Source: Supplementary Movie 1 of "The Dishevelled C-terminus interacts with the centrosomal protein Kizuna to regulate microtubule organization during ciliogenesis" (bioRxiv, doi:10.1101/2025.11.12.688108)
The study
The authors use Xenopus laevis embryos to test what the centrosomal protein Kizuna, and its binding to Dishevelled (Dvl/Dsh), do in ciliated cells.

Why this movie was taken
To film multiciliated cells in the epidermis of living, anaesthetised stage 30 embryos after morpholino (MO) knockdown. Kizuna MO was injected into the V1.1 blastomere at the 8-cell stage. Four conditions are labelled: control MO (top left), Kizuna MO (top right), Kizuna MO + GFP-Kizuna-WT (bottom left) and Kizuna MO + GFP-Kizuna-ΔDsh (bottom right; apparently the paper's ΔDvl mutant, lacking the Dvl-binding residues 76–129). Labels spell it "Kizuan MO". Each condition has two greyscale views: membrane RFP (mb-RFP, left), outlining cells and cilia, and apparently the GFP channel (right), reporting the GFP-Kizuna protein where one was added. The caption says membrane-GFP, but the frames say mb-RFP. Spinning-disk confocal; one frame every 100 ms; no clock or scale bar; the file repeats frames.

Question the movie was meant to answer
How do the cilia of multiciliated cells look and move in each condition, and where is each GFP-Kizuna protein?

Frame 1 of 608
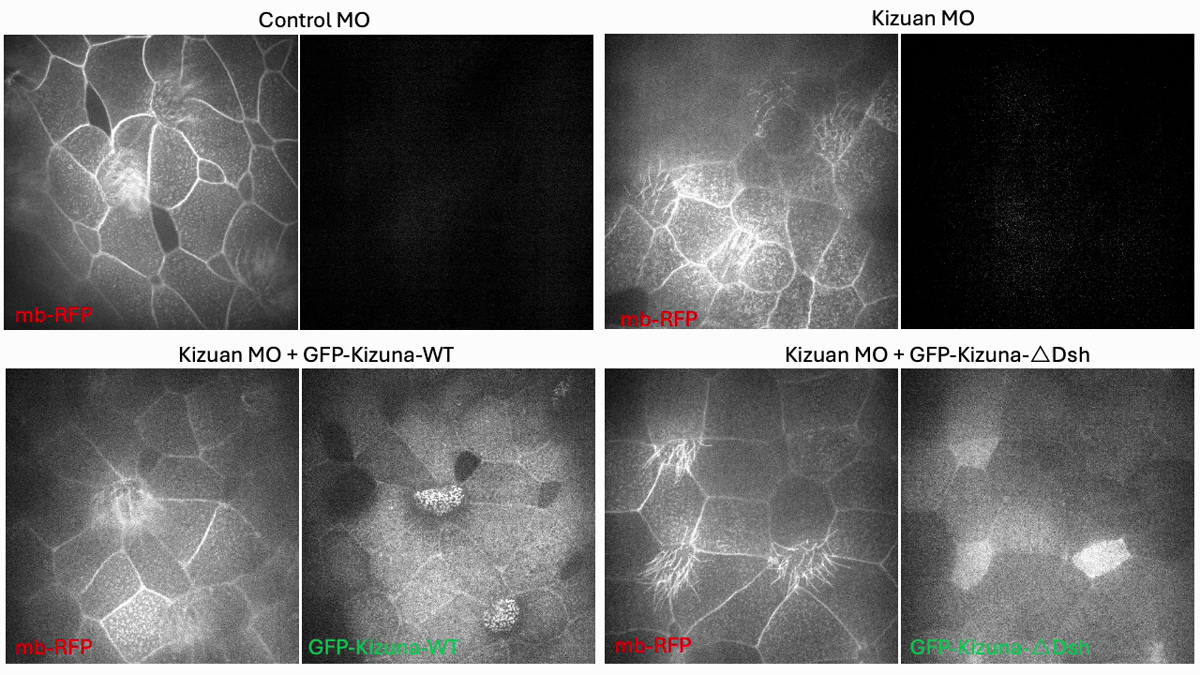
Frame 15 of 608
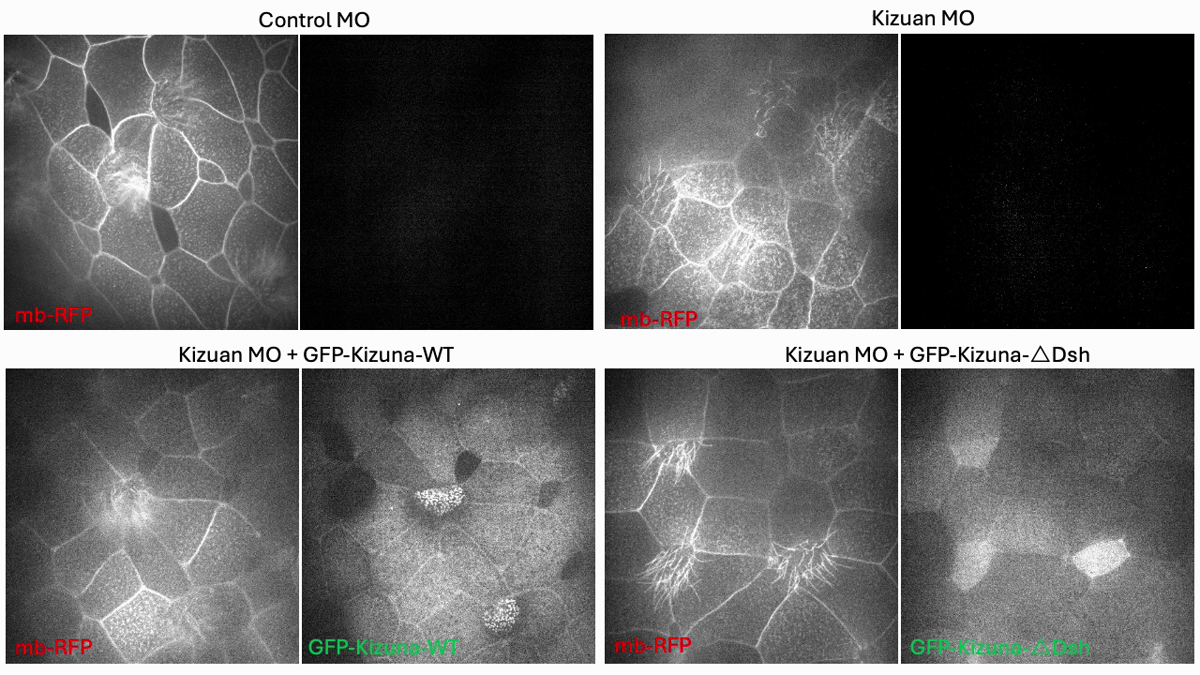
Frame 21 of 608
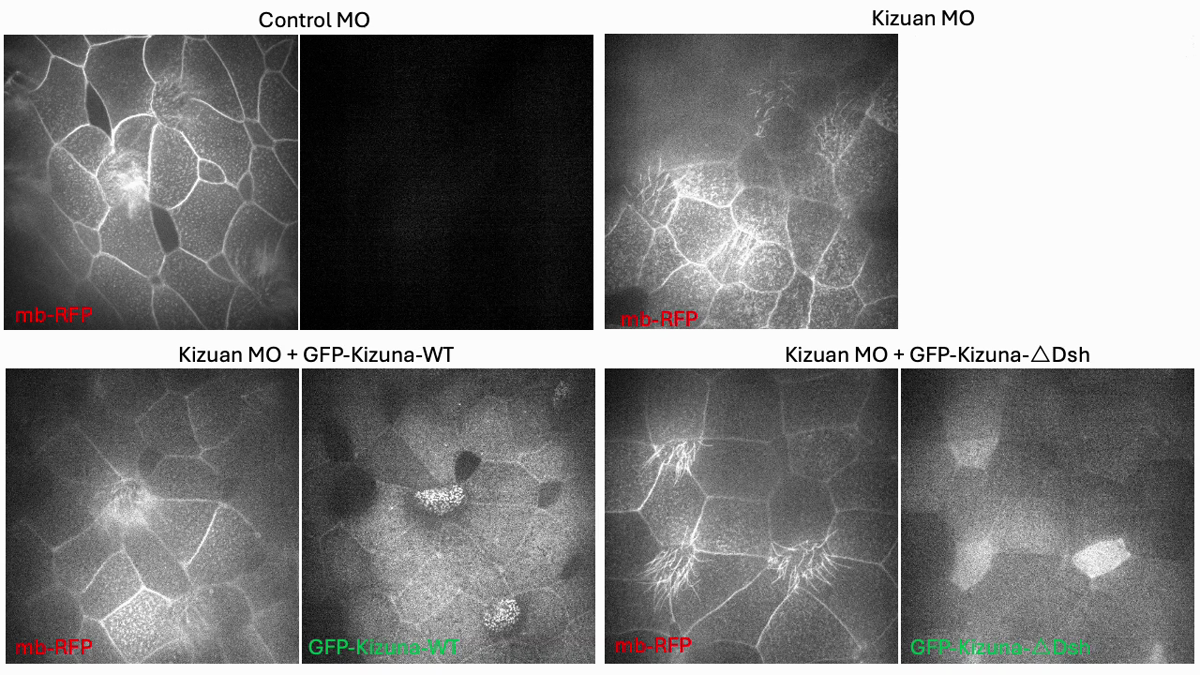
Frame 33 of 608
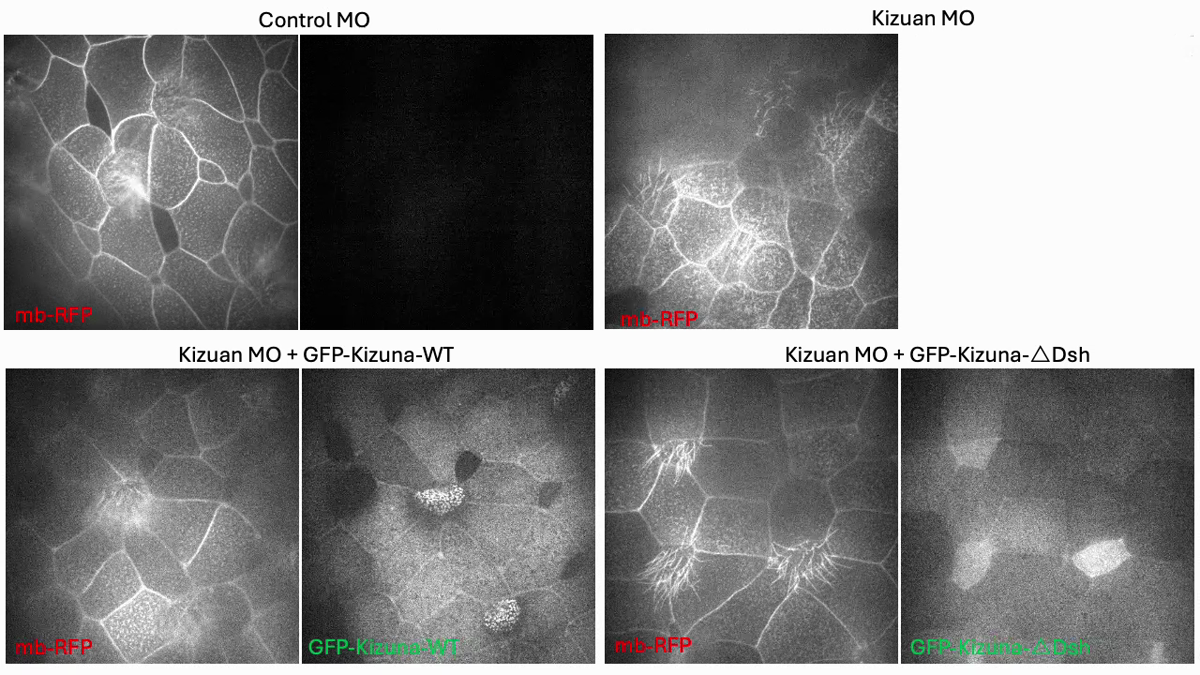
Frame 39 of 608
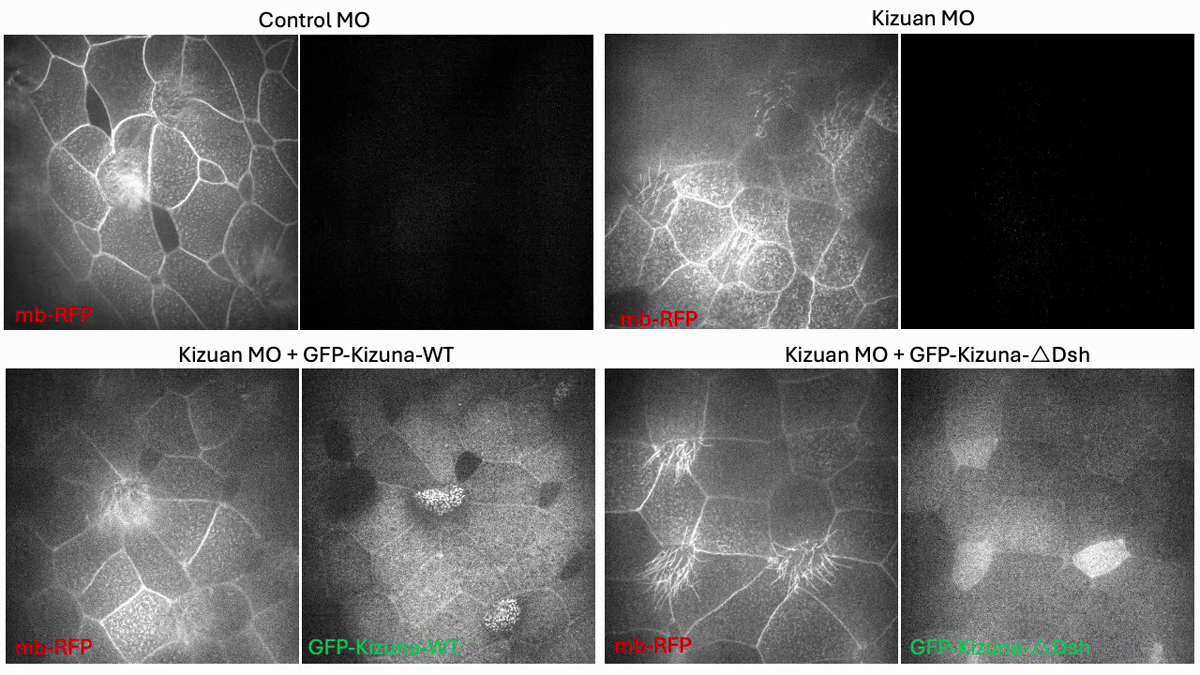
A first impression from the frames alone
Stalled knockdown cilia hold differing fixed bends, as if in rigor or stuck down. Seen: individual filaments keep the same curvature, crossings and tips for the whole movie (about 10 s), and one stays hooked into a loop. They do not visibly jitter or sway. Inference: freely floating cilia that have only lost motor drive might be expected to relax toward straighter shapes and wobble slightly. Frozen bends instead suggest dynein locked in a rigor-like state, static active bending, or cilia held to the skin by mucus or membrane. The background separates only beating from not beating, so the type of arrest is unexplained.

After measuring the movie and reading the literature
Knockdown cilia stay motionless in bent shapes
In one filmed patch of frog skin with the protein Kizuna knocked down, the cilia of all four clearly ciliated cells stayed still for about ten seconds, some straight and some bent or hooked, but the movie cannot tell whether they are locked by their motors, stuck down, or simply grown bent.

The tests that would identify the arrest (flow, washing, ATP addition, electron microscopy) cannot be run on this movie. What follows concerns stillness and shape, in one field per condition.

Multiciliated skin cells of a healthy Xenopus embryo beat continuously. The first reader noticed that knockdown cilia keep individual bends, including hooks, and suggested rigor or adhesion.

The stillness holds. The file contains 100 distinct frames, about 10 s, with fresh noise. Measured control and WT-rescue tufts stand 2.3- to 4.6-fold above noise. All 4 clearly ciliated knockdown cells and all 3 DeltaDsh cells match cilia-free background. Eleven cilia traced in three knockdown cells move bodily by at most 0.21 px and rotate by at most 2.2 degrees. The tracer reads an injected 5-degree rotation as 4.4-4.9 degrees in 6 of 7 straight traces. Only 3 of 11 are strongly bent (83-140 degrees); the others turn 26 degrees or less. Against perfect stillness, the hook's end changed 0.40 px, with a shape residual slightly above borders, and the top loop crept 0.48 px. Tissue patches reach 0.47 px at the 90th percentile, so slow creep is unresolved.

The inference is weaker. Using axonemal rigidities in PMC6249098, thermal tip motion of a 10 um cilium is about 10-84 nm, roughly 0.02-0.2 px at an inferred pixel size. Stillness alone is therefore what most intact, unpowered cilia would show. Held bends say more: a passive bend should relax in milliseconds, so each shape is a rest shape or is held. Intrinsic curvature, contact with skin, mucus or glass, and locked dynein all fit. Upright-looking cilia on one cell argue against universal sticking. Mounting is a confounder: static fields drift at most 0.14 px, beating fields 6.2 and 9.0 px.

In Movie 2, 0 of 6 knockdown or DeltaDsh monocilia visibly sweep like controls, but 2 of 6 change angle or shape slowly. In that tissue, loss of Kizuna function is not always a rigid lock.

The paper says only that knockdown severely impairs coordinated motility, citing this movie. Its figures show fewer, shorter, often curved cilia after fixation, with basal bodies and actin retained; none plots beating. The nearest paper, PMC11535434, already reports completely immotile frog multiciliated cells after Pa2G4 knockdown, with missing central pairs. What is left is the descriptive fact that these Kizuna-morphant cilia hold varied shapes.

My judgement: a real but ordinary ciliary paralysis. Rigor is possible and unsupported; adhesion is open.

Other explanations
1. Adhesion or trapping by mucus, skin or coverslip (~0.3). For: many cilia share the focal plane of the flat skin. Both static fields drift <=0.14 px over the whole movie, whereas both beating fields drift 6.2 and 9.0 px in x, so mounting may differ; beating could also cause the drift. Against: short segments and dots in the top MO cell look like upright cilia crossing the plane (inference, 1 of 4 cells), and these do not beat.
2. Dynein rigor or static active bending (~0.15). For: would hold varied bends stiffly. Against: no dynein or ATP evidence; slow shape change in 2 of 6 Movie 2 cilia, another tissue. D3 was not drift-corrected, but its base columns stay within ~1 px while distal ones move ~6 px.
3. Artefact: repeats, compression or 10 Hz aliasing (<0.05). Noise refreshes, beating is visible in the same file and beating cilia blur whereas these are sharp.
4. Poor health or pressed mount of a single embryo: not excluded (one field per condition); it overlaps with rival 1.

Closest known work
Nearest: PMC11535434 (opened). Pa2G4-morphant Xenopus MCCs range from completely immotile to slow and irregular, with abnormal doublets and missing central pairs. Same: morphant frog MCC paralysis with poor ciliogenesis. Left as new here: only that still cilia, 3 of 11 traced strongly bent, keep their shape within ~0.2 px for 10 s after Kizuna knockdown; descriptive, one field.
PMC6249098 (opened): inhibited sperm and ATP-depleted axonemes can be passively bent; rigidity differs ~70-fold between EHNA-treated and demembranated states; discusses immotile rigid central-pair-less Chlamydomonas flagella. Differs: not MCCs.
PMC4924999 (opened): static curvature in axoneme shape; beating axonemes.
PMC12755065 (opened): Lrrc56 loss depletes distal outer arms in Xenopus MCCs; held bends not mentioned in passages read.

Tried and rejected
Rejected: duplicated frames or codec freezing; lack of jitter as evidence for rigor. Not resolved: slow creep of the top loop (upper range of tissue shifts). Angle tracking of K2 and D2 in Movie 2 gave noisy outliers, unused. f8 rotation read 2.2 deg in a check and 0.8 deg in a check, and its injection was under-read, so it is unreliable. DeltaDsh trace g4 (-196 deg) may join two cilia. K1's change is small and its tip column is faint. A possible fifth MO cell at the far right edge (ratio 0.98) has no clear cilia and is not counted.

